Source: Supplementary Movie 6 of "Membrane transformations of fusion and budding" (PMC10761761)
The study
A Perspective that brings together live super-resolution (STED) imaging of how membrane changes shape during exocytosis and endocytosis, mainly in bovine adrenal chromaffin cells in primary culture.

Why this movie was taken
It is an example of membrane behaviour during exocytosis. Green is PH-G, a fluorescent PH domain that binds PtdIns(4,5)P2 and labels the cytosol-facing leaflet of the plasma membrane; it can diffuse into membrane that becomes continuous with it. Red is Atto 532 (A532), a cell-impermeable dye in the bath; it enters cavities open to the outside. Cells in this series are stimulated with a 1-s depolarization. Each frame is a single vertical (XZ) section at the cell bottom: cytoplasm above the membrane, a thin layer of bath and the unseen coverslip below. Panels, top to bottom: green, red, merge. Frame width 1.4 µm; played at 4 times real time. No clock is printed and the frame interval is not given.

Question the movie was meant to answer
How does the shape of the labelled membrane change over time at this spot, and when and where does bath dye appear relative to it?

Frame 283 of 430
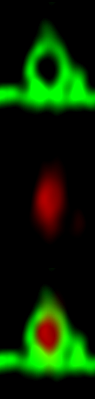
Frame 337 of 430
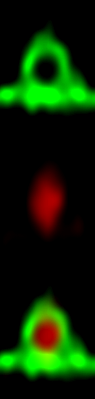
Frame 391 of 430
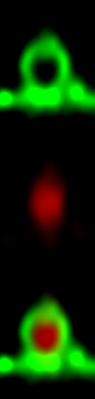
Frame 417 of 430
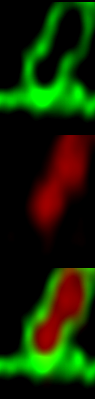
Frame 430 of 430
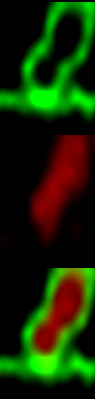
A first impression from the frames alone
The vesicle-to-vesicle opening becomes wide at once, while the opening at the plasma membrane stays unresolved for hundreds of frames. By frame 417 the waist between the lumens is clearly open, with continuous dye through it. The first vesicle's base remains bridged by PH-G from frame 61 to the end, apart from a dimmer stretch around frames 99-123. Two openings on one cavity therefore appear to expand very differently. The plasma-membrane neck may be held by dynamin, cortical actin or local lipids that are absent at the vesicle-vesicle junction, or tension may differ between them. Those causes are guesses.

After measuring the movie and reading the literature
Vesicle-to-vesicle opening widens while base stays narrow
In one filmed event, when a further vesicle fused onto one that had already opened, the passage between them became wide within about a second while the older opening at the cell surface stayed too narrow to see; the paper's figure already draws this, and the movie's smoothing, saturation and cut frames prevent a fair comparison of speed.

Not tested first: the movie cannot show how fast the waist widened, whether the base was wide outside the section, or why the openings differ. It holds one event, and the one other compound movie opened (Movie 7) does not repeat it.

A vesicle that has opened to the bath can itself receive another. Here the first vesicle appears at frames 60-61, a neighbour opens beside it, and a third joins its roof at about 411. The first reader noted that the upper opening becomes wide at once while the base never visibly opens.

The difference in final shape is seen. From 416-417 the two lumens form one cavity, walls about 420-460 nm apart, with no green between and near-lumen dye through it. The base stays bridged by PH-G, with partial dips at about 86-169 and later.

'At once' is not established. The file is an 8-frame running mean (lag-8 autocorrelation -0.4). Allowing for it, dye entered the third vesicle in about 1-3 raw frames, but loss of membrane label at the waist fits a ramp of 1 to 12 raw frames, slower at two of three points. My own earlier mixture test proved powerless. The thin channel drawn at 27 s in the paper is neither shown nor excluded.

'Unresolved' at the base is also limited. Green is clipped there; a simple blur model hides pores up to about 80 nm, but a gap of 150 nm or more in the section would show. The first opening jumps within one frame by more than an 8-frame mean allows, so the two speeds cannot be compared.

The base was probably open: first-vesicle dye does not dim for about 350 frames while its neighbour does, although the neighbour also shrinks. Apparent late widening of the base fell within earlier variation after drift correction.

Against a rule: in Movie 7 the label between the two cavities is about as bright as the plasma membrane or brighter in frames 10-15. Bases look bridged in sampled frames of three single-vesicle movies, yet Fig. 2c and 2d show plasma-membrane pores opening visibly wide.

The Perspective says the vesicle-vesicle pore may dilate, close or stay unchanged, citing this movie for dilation, and its cartoon draws a constant thin stem beside the widening upper channel. Competing dynamin and actin forces on pores are also described.

My reading: a real difference in width in one event, already drawn by the authors; speed and cause remain open. The original 2022 paper, which may hold event counts, could not be opened.

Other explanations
1. Base equally wide but out of the section or hidden by clipping: same-size gap in the section is excluded by the 2-D model; out of section is not. About 13%.
2. Base closed after filling. For: no visible pore; V1 dye falls from 182 (411) to 132 (430) after V3 opens, which sharing or bleaching could also give. Against: no dimming over about 350 frames. About 12%.
3. Waist pore narrow for up to about a second before dilating, as the paper's 27 s panel is drawn. This concerns timing and can be true together with the best explanation. Dye entry was abrupt, but green loss fits a slow ramp at 2 of 3 points, so it is NOT excluded; equally, the 27 s panel resembles frames about 413-415, which are running-mean frames, so it is not shown either. Undecided, about 50%.
4. No fusion, only an already joined vesicle 3 moving into the plane: dye and wall label arrive within a few frames as the roof label goes, but one section cannot exclude it. About 5%.

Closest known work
Nearest opened: PMC10761761 (source). Same event, dilating second pore, thin base drawn. Left as new: only the explicit comparison of the two pores, for one event.
PMC9444071 (opened): review; compound fusion on existing Omega-profiles, pores to 490 nm, actin opening and dynamin constriction; no comparison seen.
PMC11166961 (opened): visible (>60 nm) and non-visible pores, STED resolution about 60 nm in X and 150-200 nm in Z, deconvolved images; single vesicles, clathrin at the base.
PMC9205584 (Ge et al. 2022, original data): tried, not in the open collection; its counts of dilating, closing and unchanged pores are unchecked.
PMC9237132, PMC5013665: search results only. Searches on granule-granule against plasma-membrane pores found no direct comparison.

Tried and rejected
(a) Late widening of the base: at fixed rows, base dye rose from 0.22 to 0.53 of the lumen over 417-430 and green dipped to 184. After drift correction the last 7 frames average 0.42 against an earlier 7-frame maximum of 0.44 near frame 274, and green is 250-255; not distinguishable from earlier drift and fluctuation.
(b) My first claim that the waist opened within 2 raw frames: withdrawn for the waist, kept only for dye entry.
(c) My closed/open mixture test: no power.
(d) PH-G reaching V3's right wall 2 frames after dye: too threshold-dependent.
(e) First automatic waist width failed, replaced in a check.

